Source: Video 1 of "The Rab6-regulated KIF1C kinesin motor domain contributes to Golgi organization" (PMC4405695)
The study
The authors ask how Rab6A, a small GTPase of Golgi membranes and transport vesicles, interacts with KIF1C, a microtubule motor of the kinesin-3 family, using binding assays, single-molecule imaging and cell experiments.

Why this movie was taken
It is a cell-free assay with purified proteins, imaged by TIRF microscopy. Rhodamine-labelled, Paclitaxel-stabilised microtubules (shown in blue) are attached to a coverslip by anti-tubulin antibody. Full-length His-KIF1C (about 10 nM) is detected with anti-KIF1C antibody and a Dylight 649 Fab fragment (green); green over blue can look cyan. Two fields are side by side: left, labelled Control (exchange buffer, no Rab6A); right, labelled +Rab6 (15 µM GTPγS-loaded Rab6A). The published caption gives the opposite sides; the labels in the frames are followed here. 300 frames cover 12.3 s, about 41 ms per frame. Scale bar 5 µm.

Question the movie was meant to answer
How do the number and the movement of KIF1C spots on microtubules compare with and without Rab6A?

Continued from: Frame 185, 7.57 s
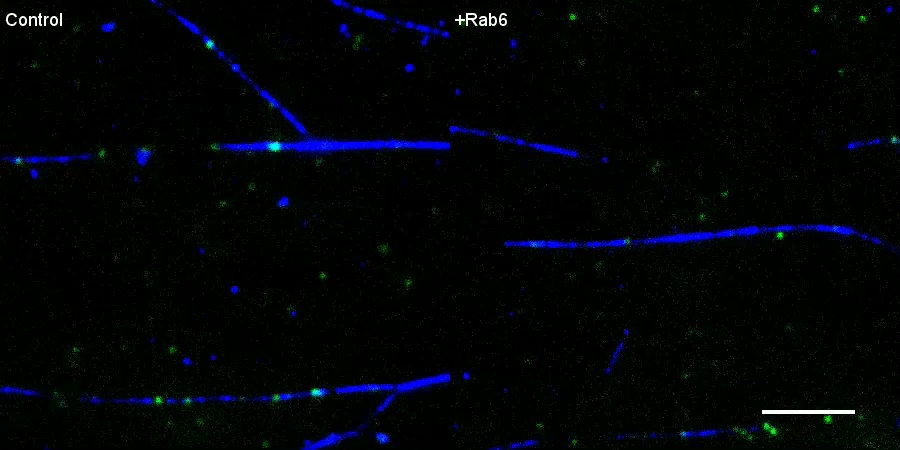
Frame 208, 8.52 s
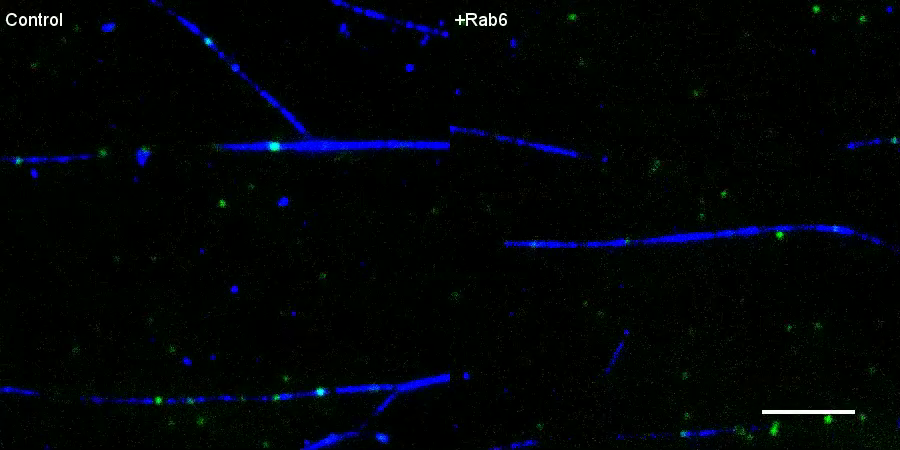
KIF1C walks on several control tracks and on the lower Rab6A filament. On the control's long lower microtubule, the unresolved close pair shifts about 0.25 µm toward the branch while fixed signals 2 and 8 µm behind hold still, so drift is unlikely. The motor that landed at 6.3 s gains about 0.15 µm in the same direction. On the bundle, a faint KIF1C beyond the junction, slow until now, moves about 0.3 µm away from the bundle's free tip. The oblique-track motor advances a further 0.2 µm away from the bundle before it pauses near 8.4 s.

KIF1C at the bundle's free tip brightens in place by 7.90 s, then fades to barely detectable. My reading of its earlier dimming as permanent loss of a motor or label was therefore too firm; flicker or exchange fits better.

With Rab6A, the walker on the lower filament gains about 0.4 µm and draws level with the stuck particle. It runs on a line slightly to one side of that particle, so the two remain distinguishable and the particle does not block it. The flickering off-track particle stays fixed on the glass.

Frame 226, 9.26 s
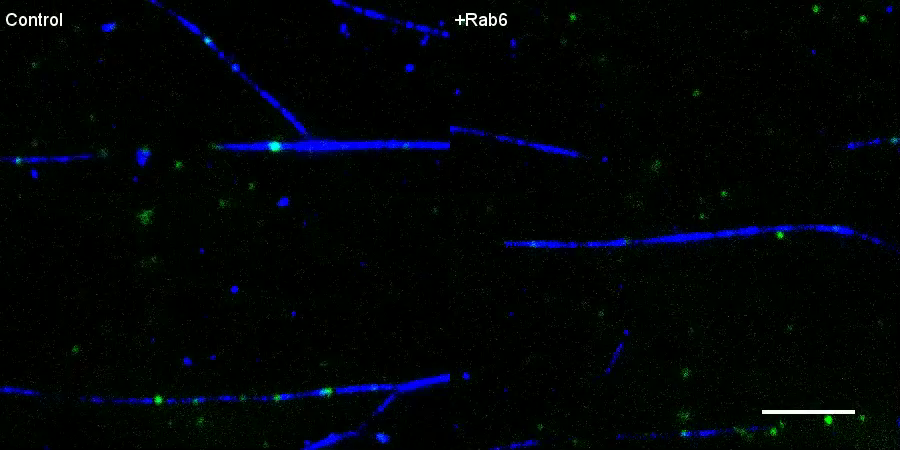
KIF1C gives a clear run on the control's long lower microtubule. The leading member of the close pair advances toward the branch in small, same-direction increments, gaining about 0.35 µm at nearly 0.5 µm/s, while the trailing one gains about half that. From about 9.0 s the signal stretches along the track as the front motor pulls ahead. Fixed signals on the same filament rule out drift. A fainter KIF1C several micrometres behind also advances about 0.25 µm toward the branch. Their shared direction supports ATP-driven stepping, with the plus end probably toward the branch. The oblique-track motor pauses, and the bright bundle signal stays anchored.

One particle settles on control glass by 9.01 s and a large assembly appears by 9.26 s, neither on a track.

With Rab6A, brief visitors appear near filament ends at 8.64 and 8.89 s without lasting. The walker on the lower filament passes the stuck particle and separates from it on the far side, gaining about 0.3 µm more, though dimmer than before. It continues along the line of the filament where the tubulin label has become too faint to see. Active Rab6A in solution does not prevent this motor from making a long run.

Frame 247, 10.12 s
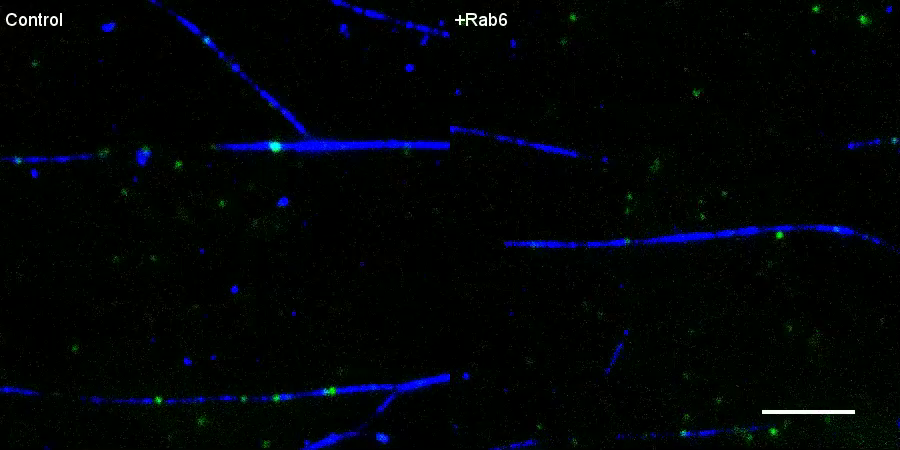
KIF1C on the control's long lower microtubule slows and separates into two. By about 9.4 s the stretched signal resolves into a bright leading spot and a dimmer one about 0.4 µm behind. Over the next 0.7 s the leading one gains less than 0.1 µm and the trailing one a little more. At 0.5 µm/s a walker would have gained more than 0.35 µm, so both have dropped to a slow creep and have not stopped entirely. The faint motor about 7 µm back moves little more and is lost by 10.12 s, through bleaching or detachment, after walking about 0.6 µm since it landed. The oblique-track motor and bright bundle signal remain nearly still.

The large control assembly leaves within about 0.1 s without docking.

With Rab6A, the walker on the lower filament keeps going beyond the stuck particle and gains another 0.3 µm or so, still dimming. The bright off-track particle flickers on and off in place, so label blinking or small excursions in depth explain it better than detachment. A signal on the long filament brightens in place, but no second run appears.

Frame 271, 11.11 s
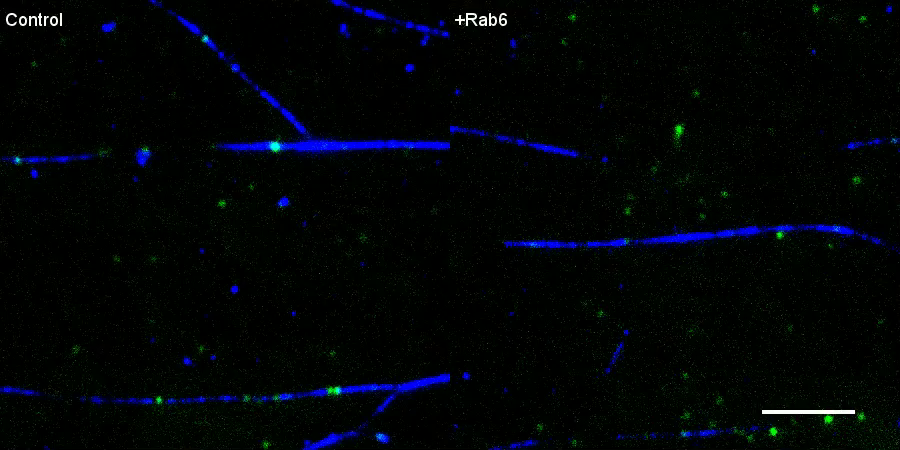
KIF1C on the control's long lower microtubule walks on after its slow stretch. Both members of the close pair move about 0.25 µm toward the branch through the interval, and by 11.11 s they are similarly bright and just under 0.4 µm apart. The fixed motor about 9 µm behind holds still, so drift is unlikely. Two motors stepping at about 0.25 µm/s explain this, and each can be followed from frame to frame. Nearer the branch, a dim bound KIF1C brightens only for a moment near 10.65 s. The oblique-track motor edges about 0.1 µm outward, and the faint motor on the bundle beyond the junction about 0.2 µm farther from its free tip.

With Rab6A, the walker on the lower filament fades as it moves a further 0.4 µm beyond the stuck particle, and by 11.11 s it is barely detectable. It has covered about 3 µm since the start. The bright off-track particle keeps blinking in place, dropping out at 10.94 s and back at 11.11 s; blinking may explain some track 'losses' too. A faint particle lodges beside the long filament from about 10.5 s, and a large cluster arrives at 11.11 s, but both lie off-track.

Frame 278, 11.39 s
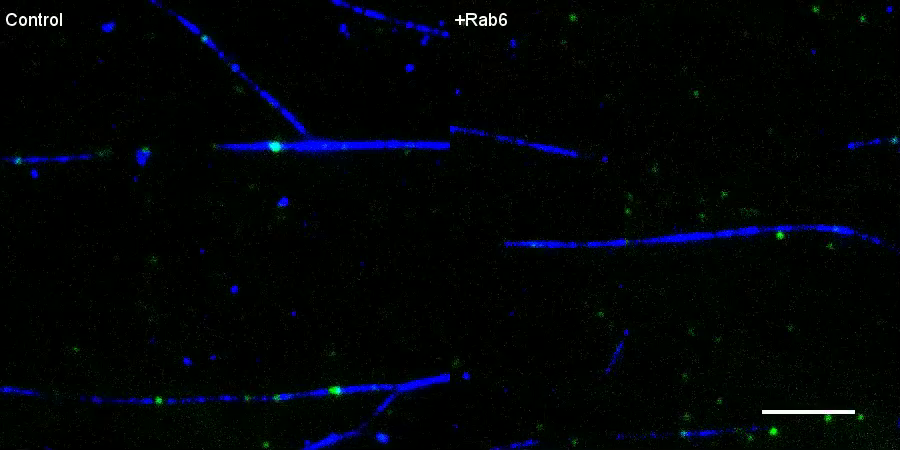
KIF1C mostly stays where it is bound over this 0.28 s, too short for a walker at 0.5 µm/s to gain more than about 0.15 µm. On the control's long lower microtubule, the close pair blurs toward one elongated signal by 11.39 s. The trailing motor has gained about 0.1 µm while the leading one barely moved, which closes the gap to about 0.3 µm, near the resolution limit. That is within reach of ordinary stepping, so the two-motor reading stands. The oblique-track motor and bundle signal hold position.

With Rab6A, the large cluster shrinks within one frame and is gone by 11.19 s without reaching a filament, so it was another aggregate passing through the TIRF layer. The intermittent off-track particle dims again in place, which supports blinking. The walker beyond the stuck particle is now lost, by detachment, bleaching or reaching the end of its track. The other track-bound KIF1C shows no run, and no lasting capture is evident. This brief interval in both fields adds little to the comparison.

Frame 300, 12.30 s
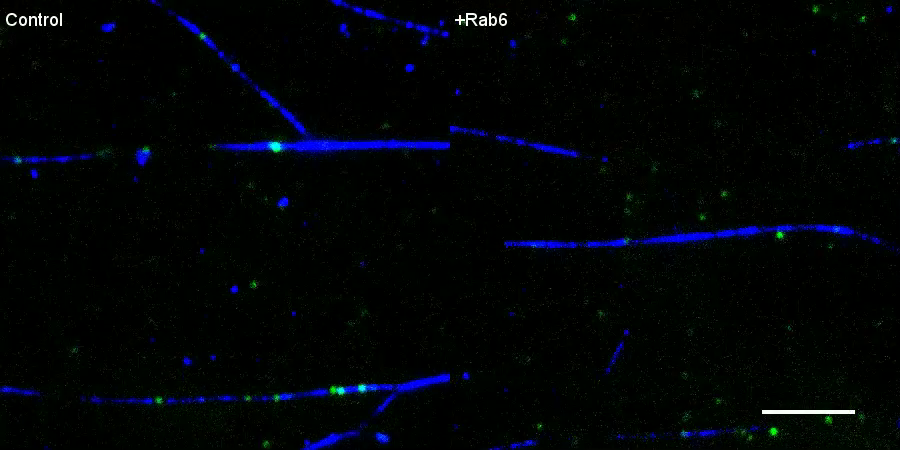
KIF1C ends the movie still being captured and stepping on the control's long lower microtubule. The close pair resolves again: its leading signal moves about 0.2 µm toward the branch while the trailing one gains less than 0.1 µm, leaving a gap near 0.4 µm. The two motors have repeatedly closed up and drawn apart while both moved the same way, as expected of motors that run and pause independently. A new bright KIF1C appears about 1.1 µm ahead by 12.14 s and persists to 12.30 s. It could not have walked there so quickly, so it probably landed from solution. The oblique-track motor gains another 0.15 to 0.2 µm outward.

With Rab6A, a cluster passes over the glass several micrometres from the long filament at 11.56 s and is gone by 11.68 s; track-bound KIF1C holds position, without lasting new capture.

Overall, control KIF1C makes more captures and far more directed advances, about ten against one, on roughly 1.4 times the track length. This is consistent with Rab6A hindering KIF1C's engagement with microtubules. The lone Rab6A-field walker covered about 3 µm, so stepping is not abolished, but one field each and few events prevent a firm rate comparison.

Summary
KIF1C is a plus-end-directed motor that binds microtubules from solution and uses ATP to walk. Many bound motors stayed fixed, including the bright control bundle signal, while others crept or ran along the same tracks, and antibody-linked particles came and went. In the control about ten signals advance. The oblique-track motor moves about 2 µm away from the bundle in 12.3 s, in runs near 0.4 to 0.5 µm/s separated by pauses of one to two seconds. On the long lower microtubule, two motors that repeatedly close up and draw apart each advance 2.0 to 2.3 µm toward the branch. All the moving signals on that filament go the same way, as directed stepping predicts. Others creep at 0.1 to 0.2 µm/s, and two brief ones reach 0.5 µm/s in the first two seconds. With Rab6A, a single motor on the lower filament walks about 3 µm in 11 s, past a stuck particle, before it fades. The main long-filament signal loses one member of a pair at 2.27 s and then only dims. Large assemblies visited both surfaces without docking.

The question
Partly. Following the frame labels, the control carries about 21 detectable track-bound signals on average against 14 with Rab6A, on about 57 and 40 µm of track. Per length that is nearly equal; for bright signals alone the control is about 1.3 times denser. The clearer difference is in activity: about ten advancing signals against one, and roughly 17 lasting appearances on tracks against four or five, some of which may be blinking. Both contrasts survive correction for track length. The one Rab6A-field walker averages about 0.27 µm/s, at least as fast as most control walkers, and makes the longest advance in the movie. This suggests that Rab6A makes productive engagement rarer but does not slow a motor already running. It rests on one field each and a single Rab6A-field walker, and the caption's opposite side assignment would reverse the conclusion.

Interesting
1. KIF1C's net speed here, mostly 0.1 to 0.3 µm/s, is below the 0.45 µm/s average reported elsewhere (PMC6584639). The oblique motor shows why in its case: it runs near that speed but pauses, as KIF1C often does in other work (PMC9631238). Other motors creep steadily, so antibody drag or partial autoinhibition may add to it. I am confident of the slow net movement and of the oblique motor's pauses. Kymographs of directly tagged KIF1C on polarity-marked microtubules would test the rest.

2. Some KIF1C stays fixed for 12 s while motors on the same microtubule advance. In another study slightly more than half of full-length KIF1C was static or nearly so (PMC9631238). These could be inactive, tightly bound or glass-stuck molecules. I am confident of the immobility but not its cause. Varying ATP and salt, comparing AMP-PNP, and counting bleaching steps would separate these.

3. Large assemblies come within reach of microtubules in both fields but leave within about 0.1 s, although several active motors together should bind well. They may hold autoinhibited motors or mostly antibody, or simply miss the track. The visits are clear; their composition is a guess. Omitting KIF1C, and labelling motor and antibody separately, would test this.

